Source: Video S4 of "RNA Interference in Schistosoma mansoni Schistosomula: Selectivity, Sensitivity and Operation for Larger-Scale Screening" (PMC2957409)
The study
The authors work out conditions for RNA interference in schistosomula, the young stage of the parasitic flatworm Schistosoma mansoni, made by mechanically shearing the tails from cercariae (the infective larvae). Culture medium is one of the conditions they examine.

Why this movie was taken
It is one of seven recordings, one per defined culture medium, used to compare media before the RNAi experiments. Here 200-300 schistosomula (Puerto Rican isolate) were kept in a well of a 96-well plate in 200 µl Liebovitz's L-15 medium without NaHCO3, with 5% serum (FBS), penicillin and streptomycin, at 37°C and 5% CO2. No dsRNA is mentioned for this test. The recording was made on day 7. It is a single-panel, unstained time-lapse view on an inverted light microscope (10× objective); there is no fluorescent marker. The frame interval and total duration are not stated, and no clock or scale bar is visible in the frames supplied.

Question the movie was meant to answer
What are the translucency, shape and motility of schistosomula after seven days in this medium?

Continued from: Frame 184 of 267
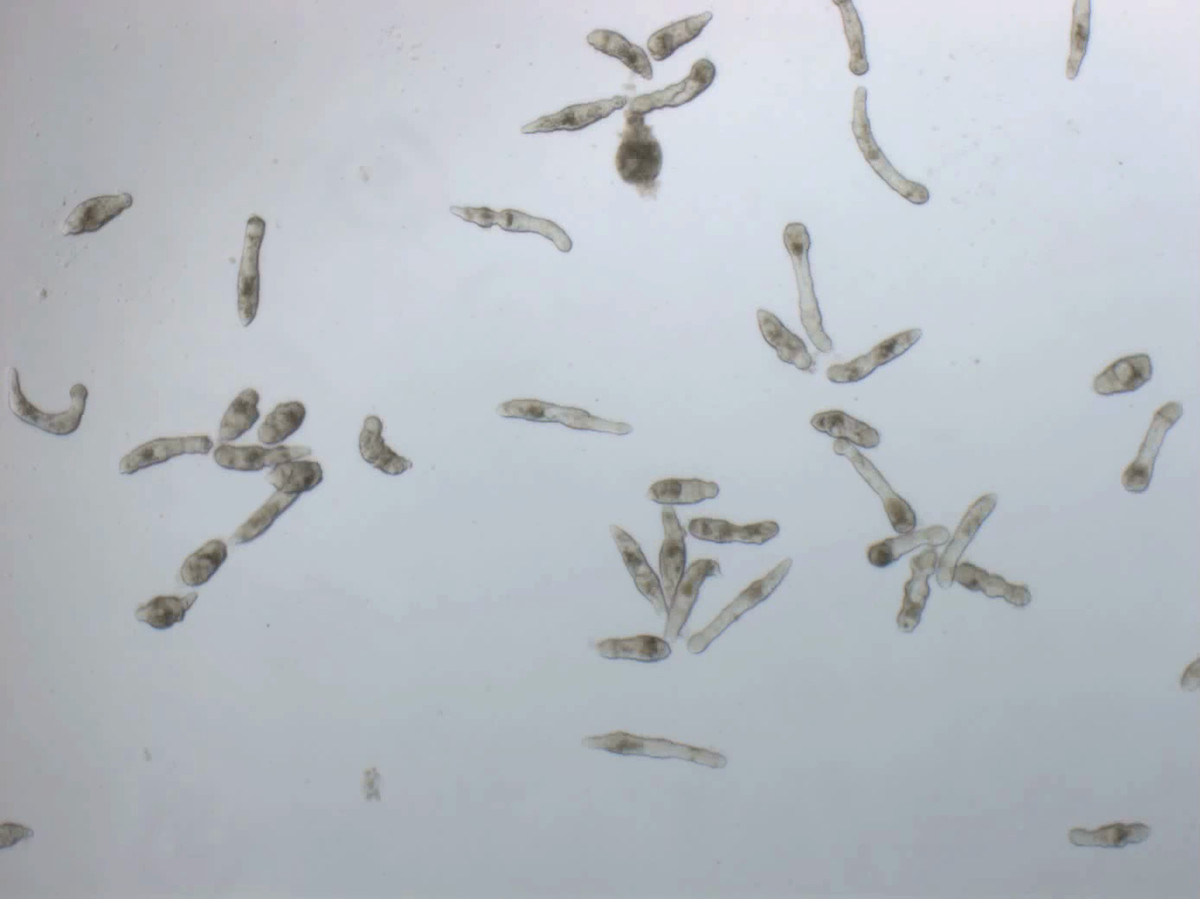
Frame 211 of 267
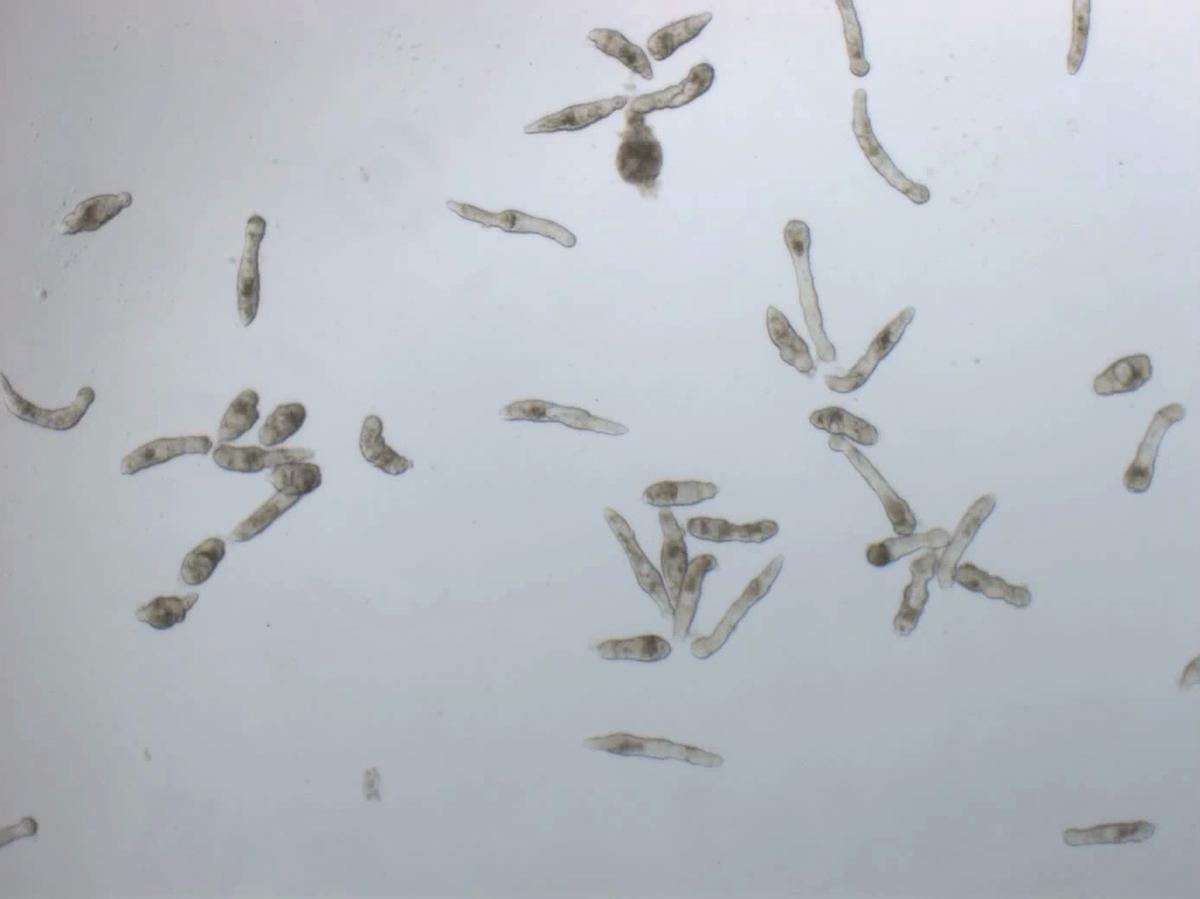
The larvae are moving out of several held postures, so those shapes were reversible muscle states, not fixed deformities. The left-edge larva opens its U-shaped curl into a shallow arc, and its tapered end passes back out of view. Longitudinal muscle along the inner side has probably relaxed. The larva above centre keeps its waisted, pointed end for most of the interval, then smooths it into an even taper late on, leaving a dark swelling at mid-body.

In the trio at upper right, one larva thins and bends mainly near the end, swinging its pointed end while the blunt end stays near its neighbours, perhaps through partial grip. The leftmost larva of the central cluster gradually lengthens and narrows, as circular squeezing would produce, while the spindle there curves. The stout lower-right larva evens into a cylinder, and another pushes a knobbed end in at the lower left edge. The opaque larva and several short, dark ones still show no clear movement.

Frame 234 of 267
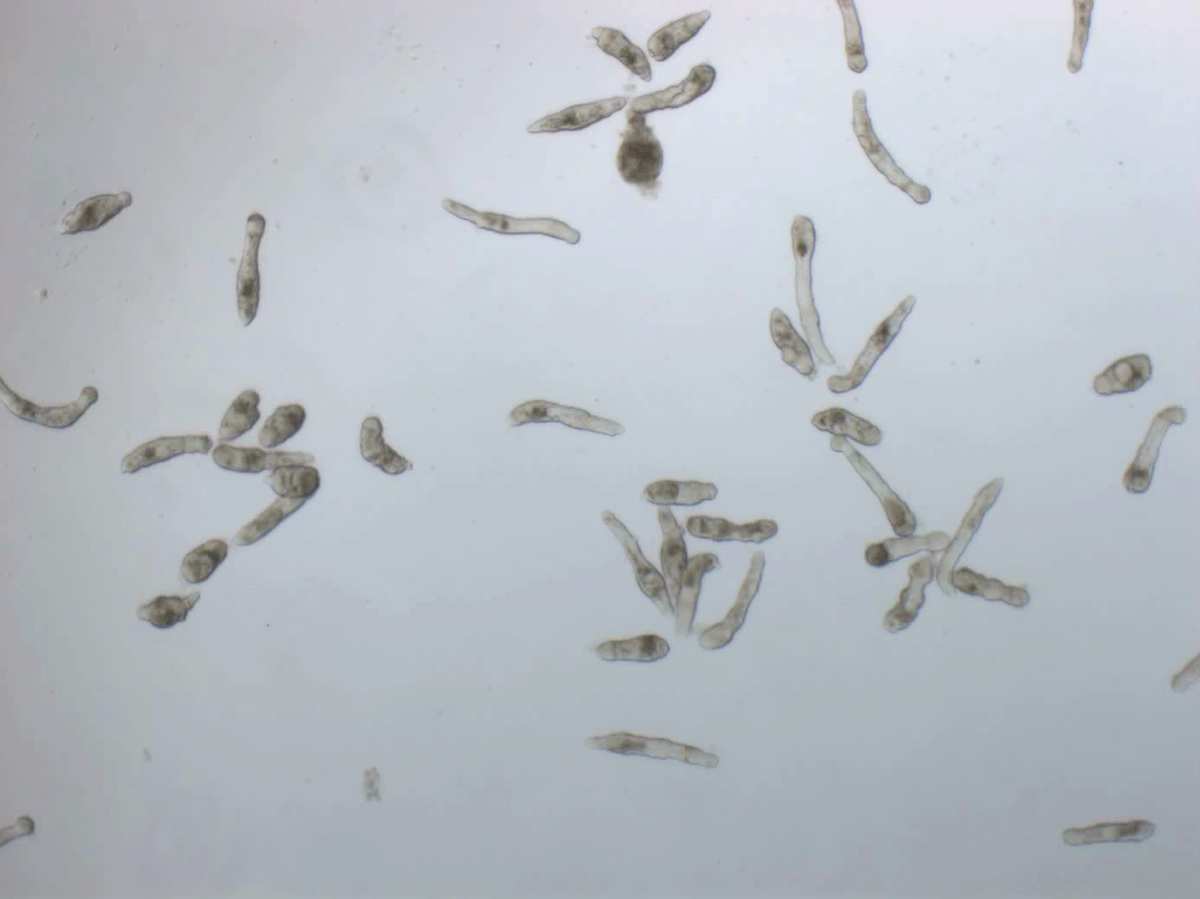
The larvae are still probing and bending, with several of the clearest movements coming quickly at the end of this interval. The slender larva in the right-hand cluster, the first seen to stretch, rapidly thins and pushes out a narrow tip again, as expected if circular muscle squeezes while longitudinal muscle yields. Its ability to repeat the stretch shows that the earlier shortening was part of active cycling.

In the central cluster, the spindle swings its free tip back toward its neighbours while its base swells, which fits one-sided longitudinal contraction pushing tissue toward the base. The leftmost larva there narrows along its upper half behind a small knob and swells lower down, another sign of regional control.

The longest larva of the upper-right trio curves and tapers its clear end. The larva above centre flattens its mid-body swelling and lengthens, so that swelling was a temporary contraction state. The opaque larva and many stout ones remain still.

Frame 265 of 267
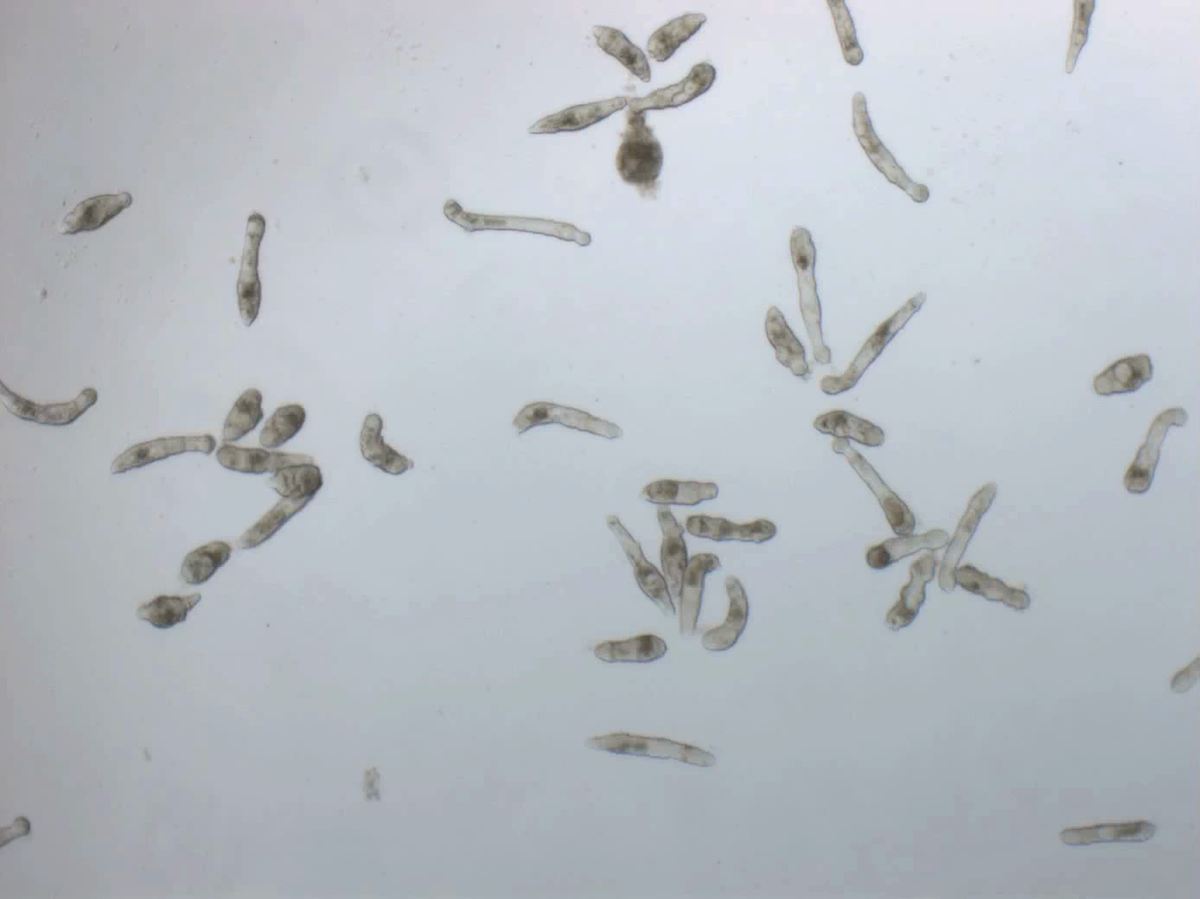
The larvae end the recording still cycling between reach and withdrawal. In the central cluster, the spindle swings its outstretched tip inward, quickly shortens into a tight curl, then partly reopens into a crescent. Longitudinal muscle on the inner side probably contracts, then partly relaxes; the base stays nearly in place, perhaps through partial grip.

The longest larva of the upper-right trio pulls in its tapered clear end, which straightens and rounds into a small knob. The larva above centre hooks one end sharply and forms a knob at the other, while its middle stays smooth and extended, so both ends can act independently of the trunk. The slender right-hand larva blunts its probing tip, whereas the top-right edge larva sharpens its own.

After seven days, many larvae therefore remain translucent and motile, though mostly in place. Several stout, dark ones barely move. The opaque larva has shifted slightly during the recording, as if nudged by its neighbours, but has never contracted or bent on its own and is probably dead.

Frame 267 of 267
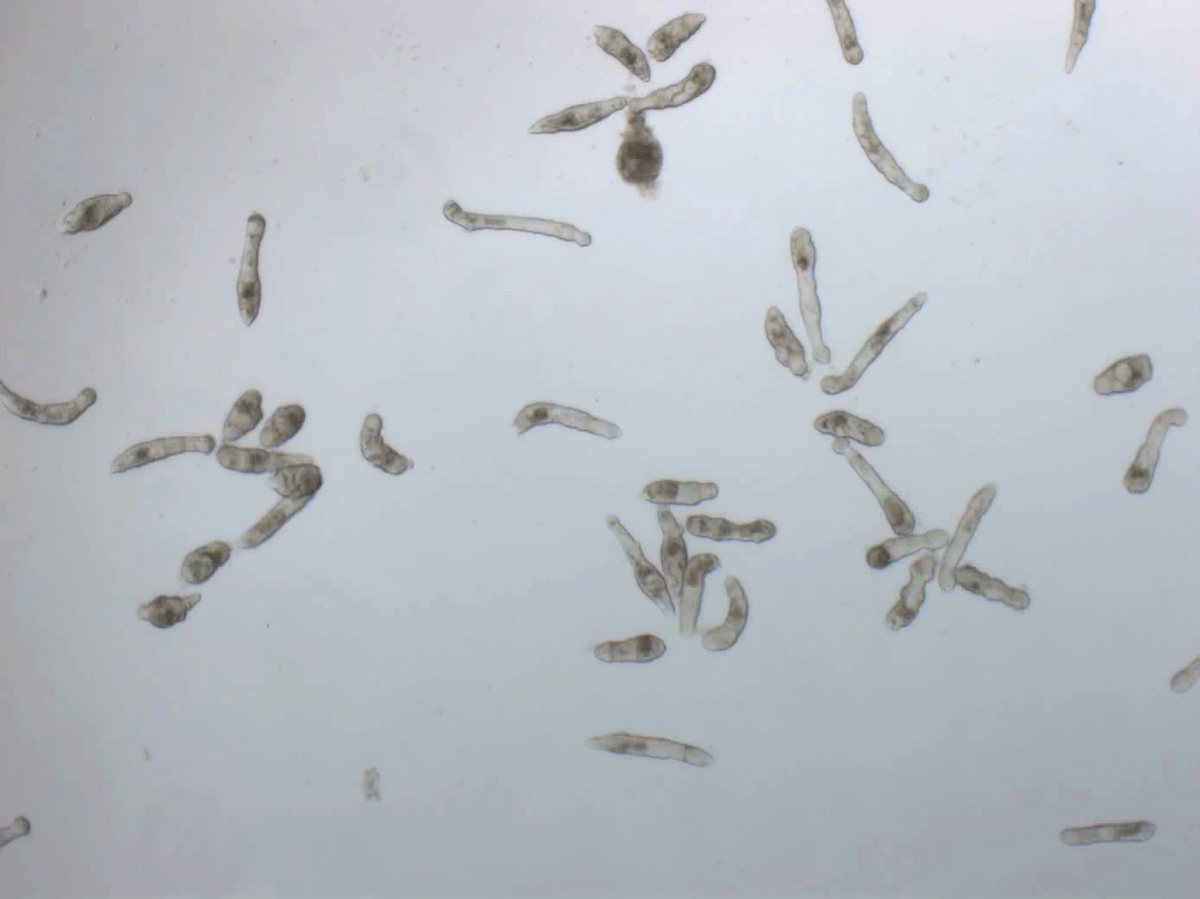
The larvae hold their postures over these last two frames, with no shape change that stands out. The central-cluster larva keeps its crescent, the larva above centre keeps its sharp hook and opposite knob, and the left-edge larva keeps its shallow arc. Because all three changed shape earlier, this stillness does not mean that they have lost motility. The interval is probably just too short compared with their slow cycles of contraction and relaxation, and muscle tone may be holding the bends in the meantime.

It also adds nothing to the case against the stout, dark larvae or the opaque one, since motile larvae look equally still here. Their condition has to be judged from the whole recording, in which the opaque larva never contracted or bent on its own. The day-seven picture therefore stands: many larvae are translucent and able to change shape, while a darker, stout subset shows little movement.

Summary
Schistosomula move by setting circular muscle, which thins and lengthens the body, against longitudinal muscle, which shortens or bends it. The fluid-rich body probably transmits these forces between regions under the flexible tegument. The recording gives no times, so frame numbers mark the sequence.

By frame 22, larvae were stretching and unbending. By frames 44–65, the mid-field larva had extended and retracted one tip while the rest of its body stayed nearly still. The left-edge larva advanced until frame 65, had withdrawn by frame 91, held a U-shaped curl at frame 150 and opened it by frame 211. The lowest larva shortened until frame 65, lengthened by almost a fifth by frame 78, held until about frame 121, then slowly shortened to the end. The stout lower-right larva began to lengthen just before frame 91, paused from about frame 96 to 150, then stretched steadily until it was nearly twice its starting length. Late on, the slender right-hand larva repeated its stretch (frame 234), and a central-cluster larva curled, then partly reopened (frame 265). Neighbours were out of phase, and most stayed in place. The last two frames showed no clear change. Several stout larvae changed little, and the opaque one only drifted slightly, never moving on its own.

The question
After seven days in this medium, many larvae are translucent, with smooth outlines and patches of darker internal material. Shapes range from slender cylinders to short, stout, darker bodies, often with knobs or waists. Many larvae stretch, bend and probe reversibly, but few travel.

The movie answers the question clearly for the overall picture: frames 1 and 267 show shape and translucency, and frames 1, 65, 150 and 211 show motility. It answers only partly for health. Several stout larvae barely move, and one opaque, granular larva is probably dead. Such a body matches published descriptions of dead schistosomula, but some die during tail removal itself (PMC6375649), so the medium need not be to blame. Compared with the companion recording in Basch medium 169, larvae here look darker (a typical point in the body blocks about 21% of the light, against 11%) and change outline less over 22 frames (about 14% of the covered area, against 25%). This suggests weaker condition in L-15, but the motility part holds only if both recordings used the same frame interval, which is not stated, and larval crowding and lighting also differ.

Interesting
1. Stoutness and darkness can depend on posture. The lower-right larva nearly doubles in length while narrowing by about a quarter, roughly as a body of constant volume should, and becomes clearer, so a single image could misjudge health. I am fairly confident for this larva, less so for others. Cultured larvae are stumpy at the skin stage and slender by about one week (PMC6375649), so stout larvae that never stretch could instead be slow to develop. Tracking individuals, then staining for dead cells, would test it.

2. One stout larva near the right edge keeps a clear, rounded area inside its outline from frame 1 to frame 267. It could be a fluid-filled vacuole, perhaps from failing water balance, or a gap enclosed by a folded body. The feature is plain, but its cause is uncertain. Focus stacks and membrane dye would separate these possibilities.

3. Several clusters have larval ends meeting at shared points, while free ends swing. Clusters can also gain contacts: a right-cluster larva slowly reaches a stout neighbour by about frame 140 and stays against it to the end. Sucker grip, sticky secretions or debris could hold the ends, or settling could have gathered them. I am confident of the arrangement only. Gentle washing, staining for secretions and high-magnification views of the contacts would help.

